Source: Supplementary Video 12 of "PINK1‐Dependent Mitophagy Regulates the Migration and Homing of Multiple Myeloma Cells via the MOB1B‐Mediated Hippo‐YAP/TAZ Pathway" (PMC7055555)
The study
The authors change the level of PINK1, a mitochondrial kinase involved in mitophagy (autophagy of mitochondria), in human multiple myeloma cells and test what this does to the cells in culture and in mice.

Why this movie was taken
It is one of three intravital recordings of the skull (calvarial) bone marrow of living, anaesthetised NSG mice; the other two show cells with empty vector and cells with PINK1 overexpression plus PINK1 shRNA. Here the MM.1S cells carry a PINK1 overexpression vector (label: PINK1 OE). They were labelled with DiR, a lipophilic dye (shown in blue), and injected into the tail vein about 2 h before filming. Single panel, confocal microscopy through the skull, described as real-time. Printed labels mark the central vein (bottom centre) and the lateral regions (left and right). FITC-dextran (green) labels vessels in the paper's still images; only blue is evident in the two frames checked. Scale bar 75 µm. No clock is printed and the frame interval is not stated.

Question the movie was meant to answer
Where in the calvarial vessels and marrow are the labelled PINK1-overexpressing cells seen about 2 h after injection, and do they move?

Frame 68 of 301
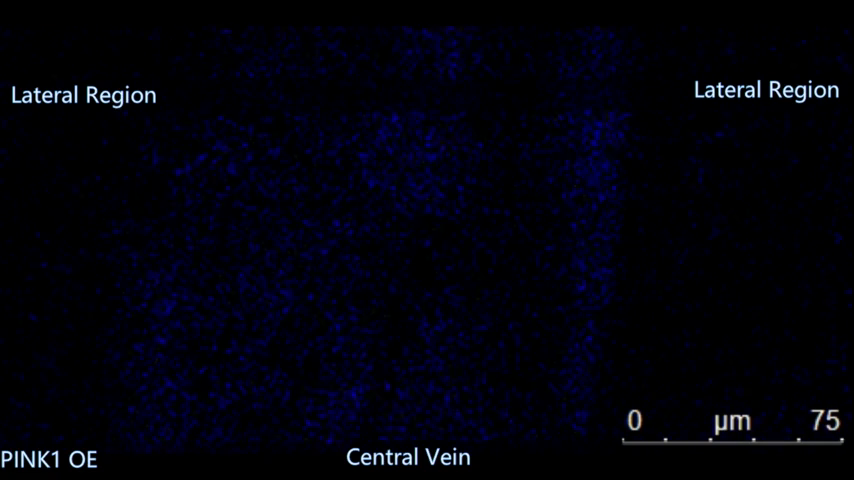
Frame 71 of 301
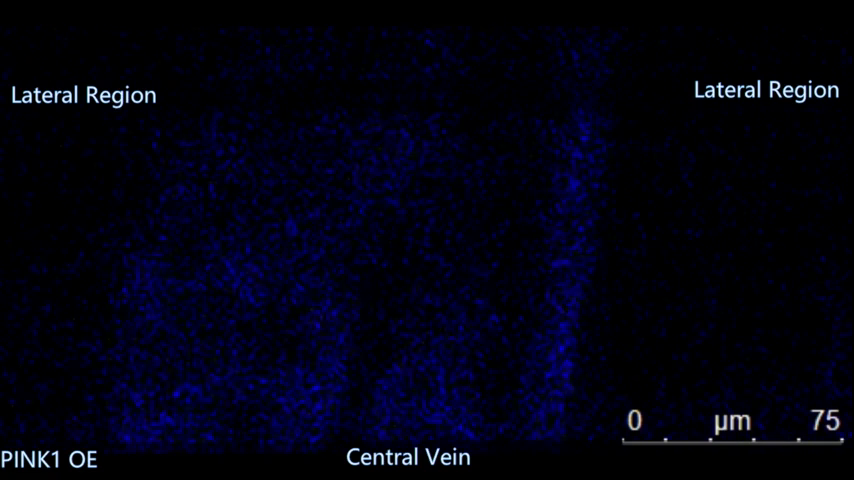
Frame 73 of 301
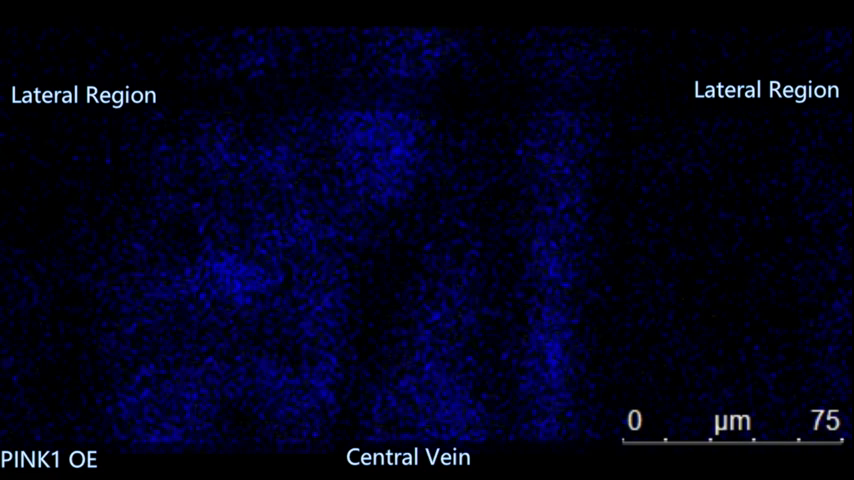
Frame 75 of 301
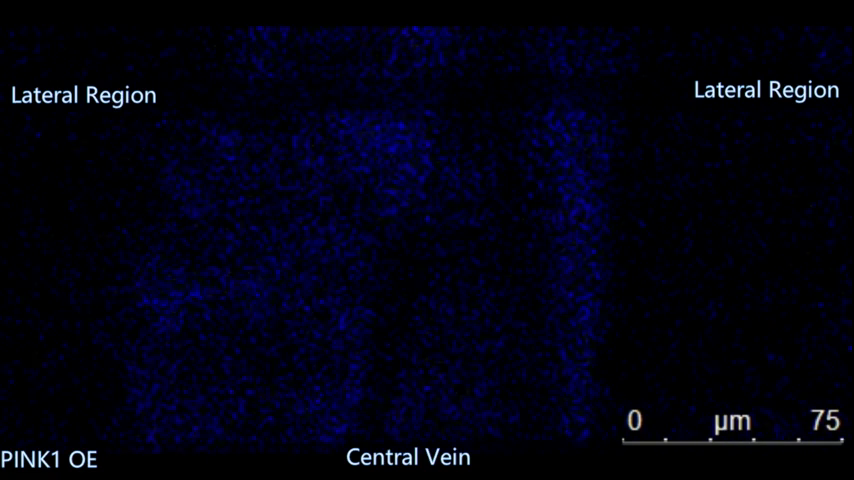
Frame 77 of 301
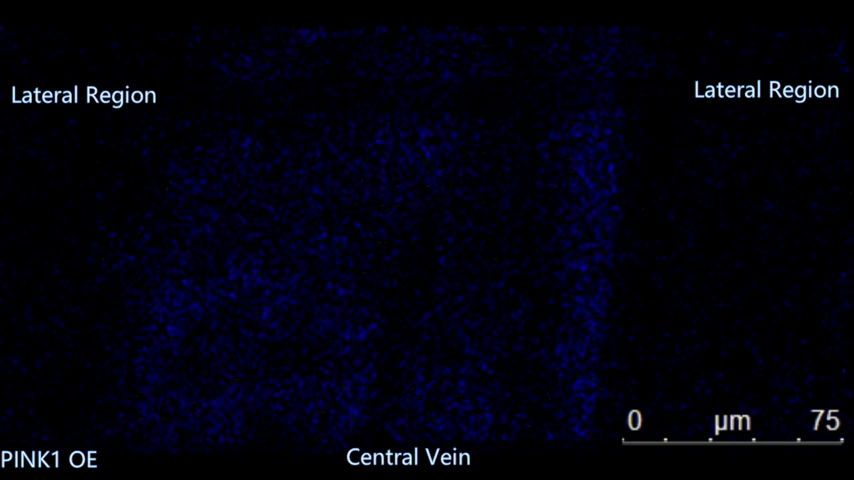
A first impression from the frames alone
The lower tissue leads the upper tissue in every displacement: probably one smooth breath sheared by raster scanning, not tilt. Seen: the lower part of the strip moves first on the way in (68, 71, 245) and first on the way back (75, 250), and the upper part catches up one scan later (73, 77, 166, 252). Approximate offsets from rest, summed from the notes and read upper then lower within each distinct scan, are about 0, 3, 7, 9, 13, 11, 6, 1, 1 µm in the first episode, 7, 9, 15, 12, 5, 1, 0 µm in the second, and 1, 4, 11, 12, 11, 6, 2, 0 µm in the third. Each series rises to a single peak and falls. Known: a raster-scanned confocal records the two ends of the field at different times. Inference: if the upper lines are scanned first, one translation of the marrow explains the unequal shifts and the slanted gap. This weakens my earlier readings of tilt or local deformation. Each breath would then be sampled at sub-scan resolution. The margin of the haze opposite the strip moves the same way as the strip, which fits translation rather than narrowing of the vein.

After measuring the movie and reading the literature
Skewed tissue jolts are motion drawn line-by-line
The bottom of the picture seems to move before the top because the laser draws each image from top to bottom while the skull marrow briefly shifts, probably, though this was not tested, with each breath of the anaesthetised mouse.

Three times in this recording the marrow field jumps about 14 µm to the left, brightens about twofold and settles within two to four scans. The first reader noticed that lower tissue is ahead of upper tissue both going and returning, and proposed one breath skewed by top-to-bottom laser scanning. The skew is confirmed in 3 of 3 displacements, and the scanning explanation is supported. Two decisive controls cannot be run: no scan with reversed direction exists, and there is no respiration trace.

The 301 frames contain 140 distinct scans. In the scan beginning at frame 71 the bright strip is displaced 15 px near the top and 37 px near the bottom; in that beginning at frame 75, 26 px at the top and 7 px at the bottom. Rest scatter is 2 px. Brightness is skewed in the same way.

A true tilt would be largest at peak displacement. Instead the top-to-bottom difference follows the speed of the movement (r = 0.84) and not its size (r = 0.03). The fitted delay down the field is positive in 15 of 15 pulses: three here and twelve in the empty-vector and rescue movies, all between 0.6 and 1.2 scan per field height. Zero delay fits worse in all 15. The same fit returned the correct delay on every one of 180 synthetic pulses with delay -1, 0 or +1. One shared delay in three fields at two magnifications points to the scanner. The microscope is a Leica SP5, a point scanner.

Some results count against a simple version. One pulse in the rescue movie hardly distinguishes positive from negative delay. A direct comparison of the bottom of one scan with the top of the next failed for shift. Sideways shift could not be measured reliably in the other two movies, so repetition rests on brightness. The movement is not a rigid translation: the left haze moves less than the strip and the outer margin least, and the brightening shows that tissue crosses the focal plane.

That the pulse is a breath is inference. It recurs about every 41 scans here and every 23-24 in the others, a plausible rate under anaesthesia only if the film plays in real time at 30 frames per second.

The source paper does not mention breathing, scan direction or motion correction in the passages, figures and legends examined. The mechanism is well known: Galene describes and corrects exactly this distortion of raster-scanned frames, and a review covers it. The finding is a correctly diagnosed imaging artefact, a warning against reading tilt or vessel movement into these three films.

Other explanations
Simultaneous tilt or stretch as cause of the skew (about 0.02): predicts lag 0 and a slope in phase with displacement. Lag 0 loses in 15 of 15 pulses; slope is out of phase; a separable mode leaves 3.2 px against 2.45 px. For: displacement is uneven across x, so some deformation or change of optical section accompanies the movement.

Bottom-to-top scan with a compensating tissue wave (about 0.01): negative lags lose in 15 of 15 pulses, narrowly in one.

Real wave led by lower tissue (about 0.01): would have to give about one scan per field in three fields of two magnifications. Only a reversed scan would exclude it formally.

Source of the movement other than breathing, such as heartbeat, twitch or stage (about 0.15): gives the same skew, so the skew test cannot separate them. Regular recurrence argues against bumps; the rate argues against heartbeat if playback is real time.

Vein narrowing: both strip edges move left together, against it. The outer left margin, however, moves less than the strip, so the reader's statement that the opposite margin moves equally is only partly right.

Repeated frames or compression: distinct scans were isolated first; the skew far exceeds rest noise.

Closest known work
PMC6037484 (Galene, eLife 2018; passages opened), the nearest: when motion is fast relative to frame rate each frame is distorted because the sample moves while the laser scans; it models the raster and corrects physiological motion. Same mechanism and same kind of source; differs in tissue (abdominal organs, FLIM).

PMC7187339 (review, small-animal multiphoton motion artefacts; passages opened): intraframe artefacts from raster scanning, line-by-line correction. Same mechanism; no calvarial example in the passages read.

PMC6201912 and PMC3543396 (abstracts only): raster warp from eye movement; filtering of cardiac and respiratory motion.

What is left as new: only that these three calvarial videos carry the artefact.

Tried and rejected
Collapse fit with free offsets: shallow second minimum near lag -0.25, so it does not settle the sign alone. Single-peak test: uses row order only, so it cannot separate lags 0 to 1.5; it does reject bottom-to-top order for this movie's shift (2.90 against 1.65 px). Seam comparison: failed for shift (8.0 against 5.4 px) and barely favoured the reading for brightness (for example 0.244 against 0.282), because the bands cover only part of a scan. Lateral shift in Videos 11 and 13: unreliable. Band y 20-45 dropped (rest SD 7 px). First run of the calibration returned nothing and was repeated. The original mp4 files were not available, so frame rate is unknown.

